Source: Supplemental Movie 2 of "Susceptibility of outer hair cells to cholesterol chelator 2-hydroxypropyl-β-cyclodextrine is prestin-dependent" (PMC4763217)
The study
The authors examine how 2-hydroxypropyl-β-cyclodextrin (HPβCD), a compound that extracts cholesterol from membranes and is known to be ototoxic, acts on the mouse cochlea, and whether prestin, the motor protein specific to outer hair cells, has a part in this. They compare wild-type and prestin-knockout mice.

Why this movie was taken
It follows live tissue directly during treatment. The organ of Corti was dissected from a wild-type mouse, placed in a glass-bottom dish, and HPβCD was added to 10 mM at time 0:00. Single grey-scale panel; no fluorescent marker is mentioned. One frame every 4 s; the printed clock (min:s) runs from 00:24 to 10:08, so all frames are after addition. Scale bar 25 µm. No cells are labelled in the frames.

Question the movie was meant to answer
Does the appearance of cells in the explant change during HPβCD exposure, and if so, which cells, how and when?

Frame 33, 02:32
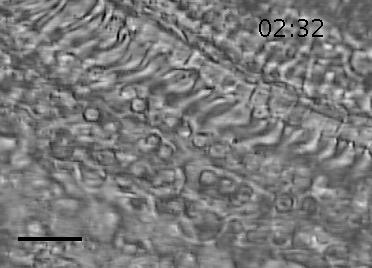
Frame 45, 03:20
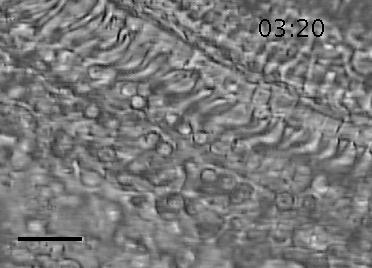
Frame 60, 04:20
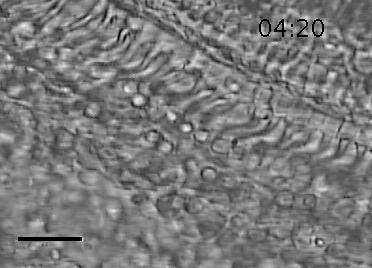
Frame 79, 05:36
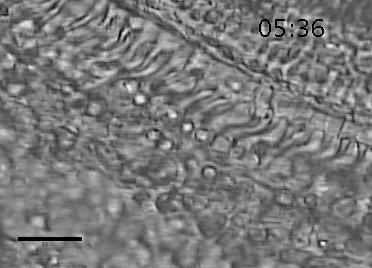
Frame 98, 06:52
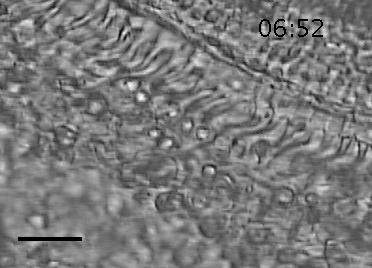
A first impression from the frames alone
Cells become compact and refractile for minutes before they open, the reverse of simple swelling lysis. Frames: bright cores narrow and brighten from about 2:30; the cell beside the pillars goes from about 4.9 to 3.1 µm before it opens at 7:16-7:24. Established: a membrane leaky to ions usually makes a cell swell before it bursts. Inference: an early loss of salt and water (for example potassium efflux), a thinner and longer cell, or cortical contraction could raise density and load the membrane. The added 10 mM HPβCD is only a small osmotic load and would not readily explain so much narrowing. A bright core seen end-on may also be light guided along the cell, so its width is not cell width. Gradual focus change could add to it.

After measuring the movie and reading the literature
Bright spots in hair cells narrow before bursting
In one mouse hearing organ treated with a cholesterol-removing sugar, the bright centres of six of eight hand-picked cell profiles narrow and brighten over minutes and four of those six then open suddenly, but a blind search found similar narrowing elsewhere, so a slow focus change is possible and cell shrinkage is not shown.

First, what went against the claim. When round bright spots were chosen automatically and measured the same way, narrowing with brightening was no commoner in the wild-type outer hair cell (OHC) field (3 of 33) than in prestin-knockout (1 of 19) or on the pillar side of the same movie (2 of 25). The test is weak: many spots are texture, and it caught three of the four hand-tracked profiles that pass its rule. But it means the effect is shown in picked profiles only, from one recording.

In those profiles it is there. Six of eight narrow over minutes. The cell beside the pillars goes from 3.9 to 2.9 µm, about 25%, less than the first reader's 37%. Five of eight open suddenly. Four of the five narrowed first; the fifth, H, barely did. Two that narrowed, F and the trio member G, did not open by 10:08, and G narrows mainly late. So narrowing neither always leads to opening nor is always needed.

Could focus do it? The OHC field drifts, jumps locally at frame 28-29, and pillar sharpness rises slowly. Against a common shift, brightening is spread over frames 47-91, and differs between adjacent profiles. Stronger cores also rise in wild type and not knockout, though only at a strict threshold. I put focus or tilt at about 30%, and a cell-by-cell lens effect at about 45%. Neither cause was tested; there is no dye, z-stack or untreated movie.

Do the cells become compact? In the best cell the dark rim stays at 5.7-5.9 µm while its core narrows, though several other rims shrink by 10-25%. The one OHC seen from the side, in Movie 1, widens from 7.6 to about 9.3 µm as it shortens. It is one cell, at a lower dose and outside the tissue. 'The reverse of swelling lysis' is therefore not established, and whole-cell water loss is about 10%.

The authors call the rupturing profiles nuclei and show condensed nuclei after eight hours in vivo (Fig. 1g). Early nuclear compaction is thus a fair lead. A small ring in Movie 1 suggests it, but defocus and a jump of the whole couplet explain it as well.

The paper already reports rapid shrinking and sudden rupture, without time traces. Measured swelling before rupture is known in pyroptosis (PMC6294780). What is left is a slow optical prelude in a few cells, cause unknown.

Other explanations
1. Slow focus or tilt change (about 30%, raised after). For: drift and local jump, rising pillar sharpness, similar changes in 2 of 25 pillar-side spots. Against: staggered timing in adjacent E and F (frames 72 and 91); abrupt ends are separate cell events. Focus would not by itself explain the openings. Missing test: focus moved through untreated tissue.
2. Nuclear compaction inside a cell that is not shrinking (about 15%). For: rims of 5-6 µm are narrower than the isolated OHC (7.4-7.6 µm); the authors call the rupturing profiles nuclei and report condensed nuclei in WT after 8 h in vivo (Fig. 1g); a small ring appears in the Movie 1 nuclear region at frames 38-65. Against: the ring fits are unstable, and the ring may be a nucleolus or defocus; at 65-66 the whole couplet jumps (cell correlation 0.36, neighbour 0.50, rod 0.96) and bundle sharpness drops. Missing test: nuclear dye.
3. Whole-cell water loss before lysis, the first reader's reading (about 10%). For: rims of C-G shrink and cores brighten. Against: A's rim is constant; the one OHC seen from the side widens (7.6 to 9.2-9.4 µm) and shortens (about 83 to 68 px by eye), about +25% volume as a cylinder (rough inference). Missing test: volume dye.

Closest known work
Nearest opened: PMC4763217 (source): same cells, with shrinking, rupture and condensed nuclei. Left as new: only the slow narrowing and brightening of the cores over minutes, in 4 of 5 profiles that opened, cause unknown. PMC6294780 (opened at passages): macrophages in pyroptosis swell up to 50% before rupture, nuclei condense at rupture; dyes and volume measured, a different cell and cause. PMC8181405 (opened at passages): cyclodextrin often ruptures isolated OHCs; no slow optical prelude in the passages. PMC5676048 (opened at passages): review of cyclodextrin toxicity. PMC6151916 (searched for shrink, swell, rupture, volume: no match). PMC12591118, PMC7723978, PMC7644884: search extracts only; OHC volume channel and apoptotic volume decrease.

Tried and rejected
Automatic spot test, WT against KO and pillar side: no difference (3/33, 1/19, 2/25). It includes texture and caught 3 of the 4 passing hand tracks, so it is weak but it is against the claim. Core counts: no trend at threshold 35, a WT rise at 45, no KO cores at 55 or above; the WT pillar-side count at 35 also went from 8 to 10-13, so count trends depend on threshold. Movie 1 nuclear ring fits jump between 6.8, 5.8 and 2.2-2.4 µm and are not used as a measurement. Integer tracking stuck and one tracker gave no output; replaced. Rim fits at the 7.6 µm limit are not interpreted. Display change and saturation rejected. My first version gave the KO core count as support without the per-spot test; that is now corrected.

